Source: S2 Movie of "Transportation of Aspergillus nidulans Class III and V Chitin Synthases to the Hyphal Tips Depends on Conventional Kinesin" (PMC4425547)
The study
The authors film fluorescently tagged chitin synthases, membrane proteins that make the cell-wall polymer chitin, in living hyphae. They ask how these enzymes are distributed and moved in the cell, and what motor proteins contribute.

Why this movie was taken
It is part of the basic description of CsmA, a class V chitin synthase with a myosin motor-like domain at its N-terminus, in a strain with its kinesin genes intact. CsmA carries GFP at its N-terminus (green) and is expressed from the alcA promoter, in place of the normal csmA gene; this strain grows normally. Cells were grown on cover slips in glycerol minimal medium, which derepresses the promoter, and imaged by fluorescence microscopy with a 63x oil objective. Single panel showing the end region of one hypha. Frames are about 500 ms apart, for about 28 s; the printed clock is in seconds. Scale bar 2 µm.

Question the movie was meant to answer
Where in this part of the hypha is the GFP-CsmA signal, and does its distribution change over the half minute filmed?

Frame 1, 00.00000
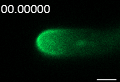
This hypha is a tip-growing cell: it extends by adding membrane and wall at its apical dome, while the wall behind stiffens. Secretory vesicles supply the dome, in filamentous fungi generally by long-range transport on microtubules and a last, actin-based step near the tip. Chitin synthases such as CsmA are multi-pass membrane proteins, so they must travel on membrane carriers to reach the surface where they extrude chitin. CsmA's myosin motor-like domain binds actin in earlier work, which could help to hold it at the apex. The movie asks where GFP-CsmA sits and whether that pattern holds for half a minute.

At the start, CsmA is strongly polarized. It is densest along the apical surface, as expected for enzyme at or just under the plasma membrane where new wall is made, and it declines along the flanks over roughly 3 µm. The cytoplasm inside the dome also carries signal, probably CsmA on vesicles plus out-of-focus membrane, with no distinct Spitzenkörper-like spot. Farther back the signal is faint and diffuse, except for a weak patch about 4.5 µm behind the tip. That patch may be a transport carrier, a cluster of them or an endomembrane compartment; whether it moves will help to tell. One frame cannot show whether the tip is growing.

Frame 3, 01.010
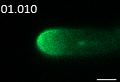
CsmA keeps its apical cap over this first second: the enzyme is still densest along the dome surface and falls off along the flanks over the same distance. The grain inside the dome rearranges from frame to frame, but this is no larger than noise, so it cannot be read as vesicles moving or fusing. A steady cap does not mean the enzyme is immobile, since delivery and removal could be balanced.

The weak subapical patch persists and stays within about 0.1 µm of its starting place, looking only slightly more compact. Kinesin- or dynein-driven cargo in fungal hyphae typically covers one to a few micrometres per second, so this patch is not on a sustained run now. That makes a paused carrier or cluster, or an endomembrane compartment holding CsmA, more likely. The tip does not visibly advance, but growth at usual hyphal rates would be only about 10 nm in this time, too little to see.

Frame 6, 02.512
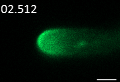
CsmA's apical cap is still in place after 2.5 s: the enzyme remains densest in a thin crescent along the dome and fades along the flanks over about the same distance. Small differences in the rim come and go between frames, so they do not show delivery or removal of enzyme.

The subapical patch's centre has again moved by no more than about 0.1 µm, but its shape changes: compact until about 2.0 s, it is drawn out obliquely by 2.5 s, with a faint extension toward the tip. This could be a carrier starting to leave a cluster, a tubule stretching from an endomembrane compartment, or a second carrier passing close by. On the other side, a fainter spot of CsmA that first adjoined the rear of the patch, about 5.6 µm from the tip, now lies apart from it at about 6.0 µm. It has moved rearward at roughly 0.2 to 0.3 µm per second, so it may be a piece slowly parting from the patch or a neighbouring compartment shifting; that is slow for a motor-driven run.

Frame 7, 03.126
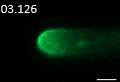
CsmA's apical cap holds through this 0.6 s step: the enzyme still lines the dome most densely and thins along the flanks over about the same distance, and the tip has not visibly advanced. Cap, dome cytoplasm and rear all dim together by about 5 to 9% at 3.1 s. A change shared by the whole hypha comes from illumination or recording, not from CsmA leaving the apex.

The subapical patch shares that dimming and is also more diffuse, about a fifth longer than at 2.5 s, but it does not lose total CsmA once the whole-hypha step is allowed for, and its centre is within about 0.1 µm. No tipward piece has separated. A carrier leaving at 1 to 3 µm per second should now lie roughly 0.6 to 2 µm closer to the tip, and no distinct spot is visible there, although a dim one could be lost in the cap's signal. This weakens the idea that the extension at 2.5 s was a departing carrier. A flexible endomembrane compartment or loose carrier cluster fits better. The fainter spot behind the patch remains separate, about 6.1 µm from the tip.

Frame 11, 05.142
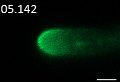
CsmA holds its apical cap through these two seconds. The enzyme stays densest along the dome, with no lasting shift in where the rim is strongest and no tip advance. At about 5 s after the start, the cap has outlasted the time a motor-driven carrier would probably need to cross this apical region, so either the enzyme is retained there or delivery and removal balance. The movie cannot yet separate these.

The subapical patch is more compact at 3.6 s, then from 4.1 s is drawn out along the hyphal axis while its centre shifts steadily about 0.2 µm toward the tip. The fainter spot behind it stays about 6.1 to 6.2 µm back, so the two CsmA structures move apart; drift of the whole hypha would carry both the same way, so this is real movement inside the cell. At roughly 0.1 µm per second, and with no piece running tipward, it fits a flexible compartment or tethered carrier cluster, perhaps tugged along a cytoskeletal track, better than sustained transport.

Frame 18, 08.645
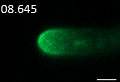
CsmA remains concentrated at the apical surface as the record passes 8 s, with no lasting redistribution along the dome or flanks. Small bright stretches of rim appear and fade between frames, so they are not evidence of individual deliveries. The tip has not advanced; its edge lies about 0.15 µm behind its starting position. With no fixed landmark, drift along the axis, focus and a slight slackening of the apex cannot be told apart, and slow growth could be hidden.

The subapical patch remains about 4.2 µm behind the tip. It lengthens along the hyphal axis, to roughly 1.2 µm by 7.6 to 8.6 s, with no piece breaking away. Persisting in one place this long argues against a single carrier in transit and favours an endomembrane compartment, perhaps Golgi or endosomal, or a tethered carrier cluster. The fainter CsmA spot behind it also persists, 6.1 to 6.4 µm from the tip, so the subapical region holds more than one such site. A still weaker signal about 7.5 µm back is hard to follow, and rapid transport of dim carriers is not excluded.

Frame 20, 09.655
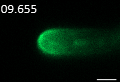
CsmA stays concentrated at the apical surface through this second. At 9.7 s the rim looks like a sharper, more continuous crescent, but dome cytoplasm, subapical patch and rear brighten with it, the hypha as a whole by about 6%. Such a shared step comes from illumination or recording, so it is not evidence that cytoplasmic CsmA has moved to the surface. One shoulder of the dome is richer than the other, as in the earlier frames.

The subapical patch keeps its place about 4.2 µm behind the tip, still drawn out along the hyphal axis to about 1.2 µm, with no piece leaving it. It looks faintly two-lobed, paler in the middle, though that is close to noise. Holding one position and length over these frames adds modest support for an endomembrane compartment or tethered carrier cluster, perhaps with CsmA in two parts. Its identity would need a second marker. The fainter spot about 6.4 µm back also stays put.

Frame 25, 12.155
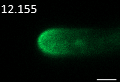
CsmA stays in its apical cap through these 2.5 s, and the tip does not advance. The whole hypha dims by about 6% at 12.2 s, cap and rear together, undoing the step at 9.7 s; this is illumination or recording, not loss of enzyme from the rim. The same shoulder of the dome has been richer in CsmA in every frame so far, by roughly 20%, and the densest point of the rim now lies a little farther onto that shoulder than in the first seconds. That could reflect uneven delivery or retention. The poorer side also has an edge about twice as blurred, however, so a tilted hypha may explain much of the difference.

The subapical patch is still drawn out until about 11.2 s, then becomes compact, roughly 0.8 µm long. Its tipward end stays in place while its rear part fades, so its centre shifts only about 0.1 µm toward the tip. No piece is seen leaving in either direction, and the fainter spot remains about 6.4 µm back. An endomembrane compartment changing shape, or a cluster whose rear part drifts out of focus, probably explains this better than a carrier advancing; a dim carrier departing between frames could be missed.

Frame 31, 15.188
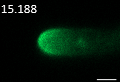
CsmA keeps its apical cap through these three seconds, with no tip advance. A small bright spot on the poorer shoulder of the dome at 14.7 s is gone by 15.2 s. A vesicle delivering enzyme could look like this, but so could noise, and nothing is seen approaching or spreading from it. Overall the other shoulder stays richer in every frame, so the asymmetry is a stable feature of this cap as imaged, although tilt could still cause it.

The subapical patch stays compact until about 14.2 s, then becomes looser and is drawn out obliquely away from the tip by 15.2 s. Its centre shifts perhaps 0.2 to 0.3 µm rearward after 13.2 s, roughly undoing the earlier tipward shift. This slow back-and-forth, far below usual motor speeds, strengthens the case for a tethered carrier cluster or flexible endomembrane compartment over a carrier making net progress to the apex. No piece visibly separates. The fainter spot, about 6.3 µm back, becomes harder to see toward 15 s.

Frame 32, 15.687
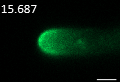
CsmA keeps its apical cap over this half second, and the tip does not advance. The crescent again looks sharper and more continuous, as it did at 9.7 s, but cap, dome cytoplasm and rear all brighten together, the hypha as a whole by about 7%. This is a second step in illumination or recording rather than a burst of enzyme reaching the membrane. The same shoulder remains the richer one. Cap shape and position are unchanged, so the dense pool of CsmA in or just beneath the apical plasma membrane persists.

The subapical patch now has a compact core about 4.3 µm behind the tip, with a fainter tail still trailing obliquely rearward. The core has moved by no more than about 0.1 µm, so the patch has regained a bright focus without travelling. CsmA may be unevenly spread through a flexible endomembrane compartment, or carriers may be loosely clustered there. The tail has not separated, so it is not evidence of a carrier leaving.

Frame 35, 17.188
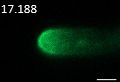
CsmA stays in its apical cap through these 1.5 s, with no tip advance. The enzyme lies a little more evenly along the crescent at 17.2 s, but the same shoulder is still the richer one. The evening-out is within frame-to-frame variation, so it does not show CsmA sliding along the membrane.

The subapical patch loses its bright core again. It is compact and rounded at 16.2 s, then dims and spreads along the hyphal axis, its centre only 0.1 to 0.2 µm farther from the tip. The oblique tail fades without separating, which again suits a flexible compartment or loose carrier cluster. At 17.2 s the fainter CsmA spot behind the patch is distinct again, about 6.1 µm from the tip, after being weak around 15.5 to 16.7 s. A faint smudge between patch and cap in the same frame is no stronger than ordinary noise, so it is not evidence of a carrier heading for the apex.

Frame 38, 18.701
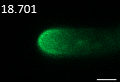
CsmA keeps its apical cap through these 1.5 s, with no tip advance. The whole hypha, rear included, dims by about 5% at 18.7 s, so the slightly dimmer rim reports illumination or recording rather than loss of enzyme. The same shoulder stays richer. Bright grains last only single frames, which is flicker rather than visible delivery.

The subapical patch tightens into a rounded spot roughly 0.6 µm across at 18.2 s, then loosens again by 18.7 s. Its centre drifts perhaps 0.15 µm tipward, reversing the last rearward shift. That is another small back-and-forth, with no piece seen leaving, so a flexible endomembrane compartment or tethered carrier cluster still fits, although focus could alter its apparent compactness.

The fainter spot stays about 6.0 to 6.1 µm back, slightly off the patch's axis, and no spot can be followed between patch and cap. A carrier much dimmer than the patch could have crossed there unseen.

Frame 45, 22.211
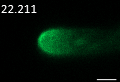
CsmA keeps its apical cap through these 3.5 s, with no tip advance. From about 20.7 to 21.7 s the enzyme is some 5 to 10% denser at the very apex than just before or after; by 22.2 s the shoulder is again the densest part. This lasts three frames, so it may be more than single-frame noise, but no carrier is seen arriving, and a small tilt or focus change could do the same. A dense pool of enzyme is evidently kept at the apical surface, by retention or by balanced delivery and removal.

The subapical patch is fairly compact from 19.2 to 21.2 s, then broadens to about 1 µm by 22.2 s, its centre still about 4.3 µm behind the tip. The fainter CsmA behind it brightens and becomes an oblique streak whose centre comes forward from about 6.1 to 5.8 µm, with a weak bridge to the patch around 20 s. The two may be parts of one extended endomembrane compartment, or carriers strung along a cytoskeletal track; the approach is slow, and no carrier is seen running on to the cap.

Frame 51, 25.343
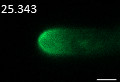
CsmA keeps its apical cap through these three seconds, with no tip advance. The shoulder that has been richer all along is now at its most pronounced, roughly 25 to 30% above the other, though the bright grains within it change each time. Retention or delivery may be slightly uneven there, but a tilted hypha remains an equally good explanation.

The subapical patch drifts rearward from about 4.3 to 4.6 µm behind the tip, mostly by 23.7 s, while it loosens and dims. The streak behind it resolves at 24.3 and 24.8 s into a separate small spot of CsmA about 5.9 to 6.0 µm back, weaker again at 25.3 s. That spot was present before and also drifts rearward, by 0.3 to 0.4 µm from about 5.7 µm, so it is not a new piece thrown off by the patch. Two regions of one endomembrane network, or two carrier clusters on a shared track, moving together would fit. The tip edge does not shift with them. The drift is slower than a sustained motor run and leads away from the apex.

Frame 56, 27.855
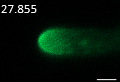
CsmA ends the record as it began, in a dense apical cap that thins along the flanks, with a little enzyme in subapical spots. The same shoulder of the dome has been richer from the first frame to the last, though less strongly now than at 23 to 25 s; hyphal tilt remains possible. All parts of the hypha brighten together by several per cent at about 26.4 s, again a step in illumination or recording. At the growth rate assumed earlier, the tip should have advanced about 0.3 µm since the start. Instead its edge lies about 0.2 µm behind, so this hypha was probably growing slowly or pausing, unless drift hid it. The cap therefore shows where CsmA is kept, not active wall synthesis.

The subapical patch remains about 4.7 µm behind the tip, loosening and then tightening into a rounded spot by 27.9 s. Its recent rearward shift has not reversed, and the fainter spot, now 6.2 to 6.3 µm back, sends no visible carrier forward. A tethered carrier cluster or endomembrane compartment still fits best. Steady overall distribution does not reveal turnover; photobleaching the cap could separate retention from balanced delivery and removal.

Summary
A hypha extends by adding membrane and wall at its tip, so membrane-bound chitin synthases must be carried there and kept there. From 0 to 27.9 s, CsmA stays in one polarized pattern: densest along the apical surface, weaker inside the dome, and fading along the flanks over about 3 µm. The hypha's total signal falls about 13%, partly in abrupt steps of 5 to 7% up or down that cap and rear share. These come from illumination, recording and bleaching, so moments when the crescent looked sharper or dimmer are not CsmA moving. Small bright grains along the rim come and go, but none can be followed as a delivery.

Two faint subapical CsmA structures persist. The main patch shifts tipward from about 4.6 to 4.3 µm behind the tip between 3 and 5 s, is closest, about 4.1 µm, near 11 s, and then goes rearward in stages to 4.7 µm. A weaker spot first adjoins its rear, parts from it in the first 3 s, sits at 6.1 to 6.4 µm until about 15 s, nears and bridges it around 20 s, and drifts rearward with it near 24 s. These slow movements suit tethered carrier clusters or a flexible endomembrane compartment better than sustained runs.

The tip does not advance; its edge lies about 0.15 µm rearward by 8.6 s and 0.2 µm at the end. Without a fixed landmark, drift or focus could cause this. In the companion S1 movie another GFP-CsmA hypha advances about 0.7 µm in 30 s, a change that would be obvious here, so slow growth or a pause is likely.

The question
GFP-CsmA is concentrated at the hyphal apex, at or just under the plasma membrane, with weaker signal in the dome cytoplasm and faint subapical spots. Its overall distribution does not change over the half minute, beyond roughly 10% shifts along the rim. Only the subapical spots shift, by a few tenths of a micrometre. The answer is clear for the cap and partial for dim transport: between patch and cap, a carrier below about 40% of the patch's brightness would be lost in noise. It does not show how the cap is maintained, what the motor-like domain or kinesins contribute, or whether the enzyme is active.

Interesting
1. The subapical patch persists for 28 s with small back-and-forth shifts. In the companion wild-type movie S5, a similar lasting CsmA patch exchanges spots with the region nearer the tip at about 2 µm per second, so such a patch can be a station that carriers leave and reach. None is seen here, perhaps because they were dim, rare or missed at 0.5 s sampling. Persistence is fairly certain; identity is unknown. Co-imaging Golgi, endosome and secretory-vesicle markers, faster, then depolymerizing microtubules, would test this.

2. The dome holds cytoplasmic CsmA without a distinct Spitzenkörper-like spot, although GFP-CsmA forms one at the advancing tip in S1 and the related synthase ChsB is mainly found there and at the tip surface (PMC10163080). The tag alone therefore does not prevent a spot. The hypha may have lacked one because it was hardly growing, but two hyphae cannot show this, and out-of-focus membrane could mask a weak spot. Confidence is low to moderate. Following CsmA and FM4-64 through growth and pauses would help.

3. One shoulder of the dome is richer in CsmA in all 56 frames, by about 10 to 30%, most strongly around 22 to 25 s. This could reflect uneven delivery or retention, perhaps before a turn in growth. The poorer side also has an edge about twice as blurred, which favours tilt at least as much. Confidence in the bias is high, in a biological cause low. Longer z-stack movies with a uniform membrane marker would show whether it predicts growth direction.

